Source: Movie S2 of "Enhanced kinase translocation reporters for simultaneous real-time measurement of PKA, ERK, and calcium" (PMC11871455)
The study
The authors redesign kinase translocation reporters, fluorescent proteins that move between nucleus and cytoplasm according to the activity of one kinase, and test them in live cultured cells with drugs that act on the PKA and ERK pathways.

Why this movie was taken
It is part of the test of response time for one ERK reporter. HEK293 cells stably express eERK-KTR1.2/emiRFP670 (shown in orange); its cytoplasm/nucleus brightness ratio is the readout, designed to be higher when ERK is more active. The cells also carry a blue ER marker, ER/mTagBFP2, which does not appear to be shown here. EGF (10 nM, a growth factor acting upstream of ERK) was added at 3 min and VX11e (5 µM, an ERK inhibitor) at 23 min; a label names the additions. Widefield imaging, 20× objective, 37 °C, serum-free buffer, single panel, one image per minute, printed clock 00:00:00 to 00:59:00. No scale bar is visible in the first or last frame.

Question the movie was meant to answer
Does the reporter's distribution between nucleus and cytoplasm change after each addition, and if so how, and how quickly?

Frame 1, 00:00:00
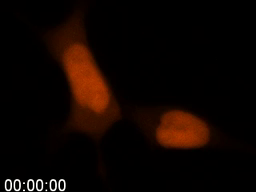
The two HEK293 cells in view have low ERK activity before any stimulus. Their eERK-KTR1.2/emiRFP670 is concentrated in the nucleus, with only a faint cytoplasmic pool marking out the tapering cell bodies. That fits cells resting in serum-free buffer, with little growth factor to drive the pathway.

The reporter is a substrate that shuttles continuously through nuclear pores. In KTRs generally, ERK docks on the sensor and phosphorylates sites next to its localization signals, weakening nuclear import and favouring export; phosphatases reverse this. The cytoplasm/nucleus ratio therefore reports the balance between kinase and phosphatase, with a lag set by transport.

EGF, due at 3 min, should activate its receptor and then Ras, Raf, MEK and ERK, pushing reporter out of the nucleus. VX11e, at 23 min, blocks ERK itself, so any return would show how fast dephosphorylation and re-import reset the sensor while EGF is presumably still present.

The cell with the elongated nucleus has somewhat more visible cytoplasmic reporter than its neighbour. That could mean slightly higher basal ERK activity, but in widefield a thicker cell body would look similar, so each cell is best compared with its own baseline.

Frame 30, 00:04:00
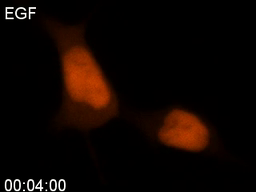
One minute after EGF, ERK signalling has not yet visibly moved the reporter: both cells still hold eERK-KTR1.2 mostly in the nucleus, with a faint cytoplasmic pool much as before. Both held this pattern through the three unstimulated minutes, so the low-ERK baseline is steady. The lag is unsurprising. In other cells, EGF receptor phosphorylation starts within seconds, but the signal must then pass through Ras, Raf and MEK to ERK, and enough reporter must be phosphorylated and exported to shift the ratio.

The cells do change shape between 3 and 4 min. The elongated nucleus becomes shorter and broader, its neighbour's nucleus tilts and narrows, and the surrounding cell margins shift. This may be an early actomyosin response to EGF, which can act before any ERK-driven change, but a mechanical disturbance from adding liquid would fit equally well. The slightly brighter nuclei probably reflect this compaction or a small focus change rather than extra import.

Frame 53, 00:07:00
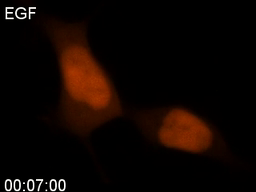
ERK signalling now appears to be reaching the reporter. By 4 min after EGF, both nuclei have lost some eERK-KTR1.2 while the cytoplasm has become slightly brighter, most clearly around the elongated nucleus and in the neighbour's process between the two cells. The distribution is nearly unchanged at 5 min and the shift emerges from 6 to 7 min, so the visible lag is about 2 to 3 min. Opposite changes in the two compartments fit net export, as newly active ERK phosphorylates more reporter than phosphatases can reset; bleaching alone would dim both. Most reporter is still nuclear, so the response is only beginning.

The cell bodies also spread slightly and the neighbour's nucleus broadens, perhaps as the earlier contraction relaxes. Flattening could dim a nucleus in widefield, so part of its loss may be geometric, but it would not readily explain the brighter cytoplasm.

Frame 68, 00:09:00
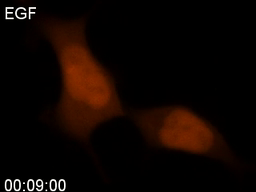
ERK activity is now driving sustained net export of eERK-KTR1.2 in both cells. Between 4 and 6 min after EGF, each nucleus dims step by step while its surrounding cytoplasm brightens, so the cytoplasm/nucleus ratio keeps climbing. Nuclear outlines barely change over these minutes, which strengthens the case for transport over the flattening considered earlier.

The two cells respond at the same pace: each nucleus has lost roughly a third of the brightness it held at 4 to 5 min. The cell with the elongated nucleus looks further along because its cytoplasm was already brighter at rest, so its nuclear border blurs sooner, while its neighbour's nucleus still stands out clearly. Neither cell has reached equal brightness in the two compartments. In widefield, cytoplasm above and below the nucleus also adds signal there, blunting the apparent ratio.

The first cell's margin beside its nucleus edges outward and the processes facing each other nearly meet, perhaps as the cells re-spread after the earlier contraction. Brighter cytoplasm also makes thin margins easier to see, so part of this advance may be only apparent.

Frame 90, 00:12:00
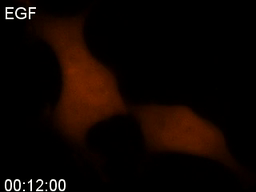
ERK activity has now driven about two thirds of the nuclear reporter loss seen so far under way, and the nuclear pool stands out only weakly from the cytoplasm. At 9 min after EGF both nuclei are still somewhat brighter than the cytoplasm beside them, so eERK-KTR1.2 is approaching equal brightness but has not reached it. The cell with the elongated nucleus loses its sharp nuclear border by about 11 to 12 min on the clock, and its neighbour's nucleus remains the easier to make out. Both nuclei dim at nearly the same pace, so the difference reflects the neighbour's lower starting cytoplasmic signal rather than a delay in its ERK response.

Because cytoplasm above and below the nucleus adds light there, the true nuclear concentration is probably lower than it looks. Continued export need not mean ERK is still rising; sustained activity would do, as transport catches up.

Both cell bodies also bulge outward beside their nuclei, mostly after 10 min, which suggests that re-spreading continues, although brighter cytoplasm also makes thin margins easier to see.

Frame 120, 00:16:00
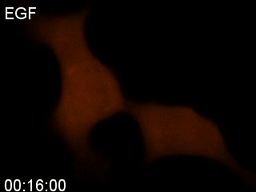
ERK activity is still driving eERK-KTR1.2 out of the nucleus 13 min after EGF, more slowly than before but with no plateau yet. At 12 min each cell kept a brighter patch in its nuclear region. These patches fade over the next two to three minutes, leaving both cell bodies almost uniform by 15 to 16 min, so the visible nuclear excess has gone. Each nucleus loses about a fifth of its remaining brightness over these four minutes, and the cytoplasm brightens meanwhile, most clearly in the neighbour's process toward the first cell. These opposite changes show that net export continues.

The slowing is expected as less reporter is left in the nucleus to export while re-import goes on. Neither nucleus refills, so there is no visible sign yet of the decline that negative feedback can bring in other growth-factor-treated cells [PMC4023404].

Total reporter signal falls by only about 3%, which bleaching could explain and which is far too little to account for the nuclear loss. Cytoplasm lying over the nucleus could now hide how depleted it is. The cell margins shift only modestly.

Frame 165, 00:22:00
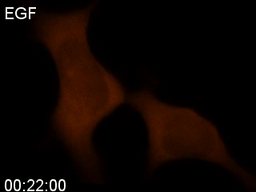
ERK activity is keeping net export going, and both nuclei now hold visibly less eERK-KTR1.2 than their cytoplasm, reversing the resting pattern. The first cell's nucleus starts to appear as a darker area at about 17 min and its neighbour's at about 18, and both borders sharpen gradually to 22 min, 19 min after EGF. Near-uniform brightness was therefore only a crossing point, not an end state. This phase is much slower than the steep shift between 6 and 12 min, probably because little nuclear reporter remains to export while re-import continues.

Neither nucleus refills, so ERK has not visibly lost its advantage over the phosphatases.

The first cell's margin draws to a point toward its neighbour, which extends a process to meet it as the gap below them widens, and the first cell's lower process becomes more distinct, so remodelling continues. If the cells are also flattening, less cytoplasm over the nuclei would sharpen the contrast, so not all of this late gain need be export.

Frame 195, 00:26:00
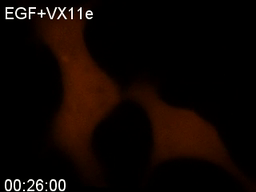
VX11e has quickly removed ERK's advantage, and reporter is now moving back into both nuclei while EGF is presumably still present. The nuclei are still clearly depleted at 23 min and hardly any brighter at 24; both are brighter by 25, when only faint outlines remain, and eERK-KTR1.2 is almost uniform by 26, 3 min after the inhibitor. With ERK blocked, phosphatases probably strip the sensor and restore import. Refilling shows within 2 min, about a minute sooner than the EGF response, plausibly because VX11e acts directly on the kinase without an upstream cascade. The nuclei are not yet refilled to their resting excess.

The first cell narrows and shifts at 24 min, and some margins of its neighbour move too. Margins moved more than twice as far just after EGF. Liquid addition could explain the response common to both, but the larger one leaves room for an added cytoskeletal effect of EGF. The slight loss of contrast at 24 min may owe more to this shape change than to transport. Afterwards the first cell's cytoplasmic rim dims as its nuclear area brightens, favouring re-import.

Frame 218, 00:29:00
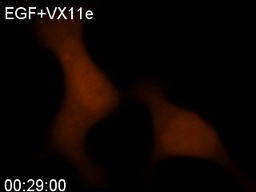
Phosphatases and nuclear import now dominate the sensor cycle, and both nuclei have regained an excess of eERK-KTR1.2 by 29 min, 6 min after VX11e. A slightly brighter nuclear region shows at 27 min, more obviously in the first cell, and both nuclei stand out by 28 to 29. Their cytoplasm dims over the same minutes, most clearly in the neighbour's process and the first cell's lower body. These opposite changes support re-import over the thickening or defocus I allowed for at 26 min. Nuclear borders remain softer than at rest, so recovery is incomplete.

The first cell's nucleus looks ahead only because it is the brighter of the two throughout. Relative to how far each nucleus had emptied, its neighbour refills at least as quickly, so there is no sign that the first cell cycles or transports the reporter faster. Two cells cannot settle small differences.

The first cell's lower body also narrows modestly, which could exaggerate its cytoplasmic loss.

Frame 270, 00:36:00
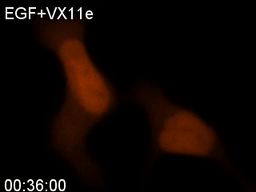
With ERK still blocked, dephosphorylation and nuclear import have carried eERK-KTR1.2 back to a strongly nuclear distribution in both cells, 13 min after VX11e. Nuclear borders sharpen steadily from 30 to about 33 min, and contrast then builds more gradually to 36. The nuclei brighten while the cytoplasm, including the first cell's lower body and the neighbour's process, keeps dimming, so this is redistribution rather than bleaching. Slowing is expected as the cytoplasmic pool available for import runs down.

The neighbour's nucleus brightens little after 33 min, while the first cell's is still gaining. The first cell's nucleus also narrows slightly, so some of its late gain may be thickening rather than import.

The pattern now resembles rest, although EGF is presumably still present. The earlier export was therefore reversible, and its loss under VX11e points to dependence on ERK activity. Small darker patches inside the nuclei are probably nucleoli, which tend to exclude such proteins. The first cell's margin facing its neighbour seems to recede, but dimmer cytoplasm makes thin edges harder to see.

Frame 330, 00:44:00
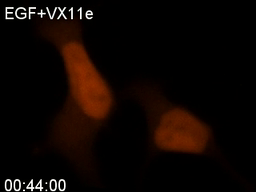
With VX11e still on board, import keeps its advantage, and eERK-KTR1.2 becomes only slightly more nuclear in both cells up to 21 min after the inhibitor. The nuclei brighten a little while the cytoplasm fades, notably in the neighbour's processes. Most of the re-import was therefore over by about 36 min, and the sensor is probably settling at a low-ERK balance of continued shuttling. Neither nucleus empties again, so the block on ERK holds, though EGF is presumably still present.

Both cells keep remodelling while ERK is inhibited, so this slower movement probably does not require high ERK activity. The neighbour's nucleus shifts gradually toward the first cell and becomes more angular. The first cell's nucleus narrows slightly, and its lower body spreads into a broader, fainter sheet, most clearly between 42 and 44 min. Spreading thins the cytoplasm, so part of its late dimming is probably geometric, and the small rise in nuclear contrast should not all be credited to import.

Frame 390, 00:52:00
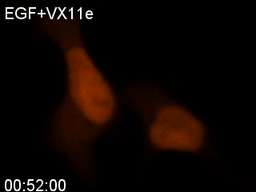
The sensor has settled close to its low-ERK balance: eERK-KTR1.2 stays strongly nuclear in both cells from 21 to 29 min after VX11e. Both nuclei hold a steady brightness, and the small gain seen up to 44 min has essentially levelled off; the neighbour's cytoplasm fades a little further, which thinning of its process could explain. A steady distribution probably still involves continuous shuttling, with phosphatases keeping the sensor in its import-favouring state. Neither nucleus loses reporter to its cytoplasm, so ERK shows no sign of escaping the inhibitor, although EGF is presumably still present.

The cells keep moving slowly under this block. The neighbour's nucleus continues toward the first cell and its outline becomes more rounded; its far margin retracts by a similar distance, so the whole cell body seems to be shifting rather than the nucleus alone. The first cell's nucleus slides toward its lower body and tapers at the opposite end, probably under cytoskeletal forces. The first cell's spread lower body draws in slightly at its outer edge, so the spreading noted at 44 min does not continue. The darker patch in its nucleus persists and becomes clearer, consistent with a nucleolus.

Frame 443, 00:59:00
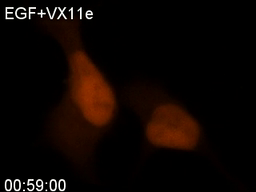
The sensor holds its low-ERK balance to the end: 36 min after VX11e, both nuclei keep their strong excess of eERK-KTR1.2, with no renewed export. ERK therefore appears to stay blocked.

What still changes is nuclear shape and position. The first cell's nucleus slides slightly further toward its lower body; its opposite end narrows and dims while the broad part brightens a little. Pulling or squeezing by the cytoskeleton probably thins that end, so this looks like a thickness difference in widefield rather than local transport. The neighbour's nucleus keeps drifting slowly toward the first cell. The first cell's presumed nucleolus flattens into a narrower band, perhaps as the nucleus deforms.

Over the movie, export became visible 2 to 3 min after EGF and continued slowly to 22 min, while re-import showed within 1 to 2 min of VX11e and was largely complete by 13 min. Without an EGF-only comparison, some EGF signal decline could have contributed to the return, but its prompt onset points to the inhibitor.

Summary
The reporter eERK-KTR1.2 shuttles between nucleus and cytoplasm: ERK phosphorylation favours export, and phosphatases restore import. Both HEK293 cells began with mostly nuclear reporter, as expected for low ERK activity in serum-free buffer. After EGF at 3 min, little moved until 6 to 7 min, when the nuclei dimmed and the cytoplasm brightened, at the same pace in both cells. Export was steepest to about 12 min, then slowed. The cells looked almost uniform by 15 to 16 min, and nuclear depletion appeared from about 17 to 18 min and sharpened to 22 min. ERK therefore seems to have stayed ahead of the phosphatases for 19 min of EGF.

VX11e at 23 min reversed this. The nuclei were refilling by 25 min, both cells were almost uniform by 26, and a nuclear excess had returned by 29. Re-import was largely complete by 36 min and levelled off after about 44. The pattern then held to 59 min, while both nuclei slowly moved and changed shape and the neighbour's cell body shifted toward the first cell.

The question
Yes, clearly for direction and approximately for speed. EGF shifts reporter from nucleus to cytoplasm: the nuclei stand out at 0 min, lose contrast at 9, and are darker than the cytoplasm at 22. The shift is visible 2 to 3 min after addition, nuclear loss is half done at 6 to 7 min, and it continues for about 19 min. VX11e sends reporter back, visibly within 2 min, half done at about 4 to 6 min and mostly by 13 min (36 min frame), and it stays nuclear to 59 min. One-minute sampling, two cells and widefield overlap limit the precision. This movie has no EGF-only or vehicle arm. In the companion movie given EGF and then forskolin instead of VX11e, the nuclei refilled only slightly and did not regain their resting excess by 59 min. Loss of the EGF signal alone is therefore unlikely to explain the fast, strong return here, though forskolin may itself affect ERK.

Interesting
1. Reversal starts about a minute sooner than activation (1.5 to 2 min against 2.5 to 3), and its halfway point comes somewhat earlier. Once under way, nuclear refilling and emptying are similar in speed, at least in the first cell, so much of the difference may lie in the signalling delay from EGF receptor to ERK rather than in transport. Near-uniform brightness comes much sooner after VX11e mainly because the cells start closer to it. I am fairly sure of the earlier onset, less so of the cause. Finer sampling, phosphatase inhibitors, and direct phospho-ERK and phospho-reporter time courses would test it.

2. Both cells change shape within a minute of each addition. Companion movies show a similar jump after every drug addition, which favours mechanical disturbance as a shared cause. The jump is larger for EGF than for VX11e here, and tends to be large for EGF in the companions, even as the second addition, so a rapid cytoskeletal response to EGF may add to it; one forskolin addition was about as strong, so confidence is moderate. Adding vehicle alone, with a membrane marker, would separate them.

3. The first cell's nuclear region looks broader at 22 min under EGF and narrower by 36 under VX11e, and its contact with its neighbour seems to recede. ERK-dependent spreading could flatten the nucleus, but confidence is low because reporter redistribution changes which borders are visible. Both nuclei still drift and deform under VX11e, so such movement probably does not need high ERK activity. A DNA stain, confocal volumes and myosin inhibition would help.

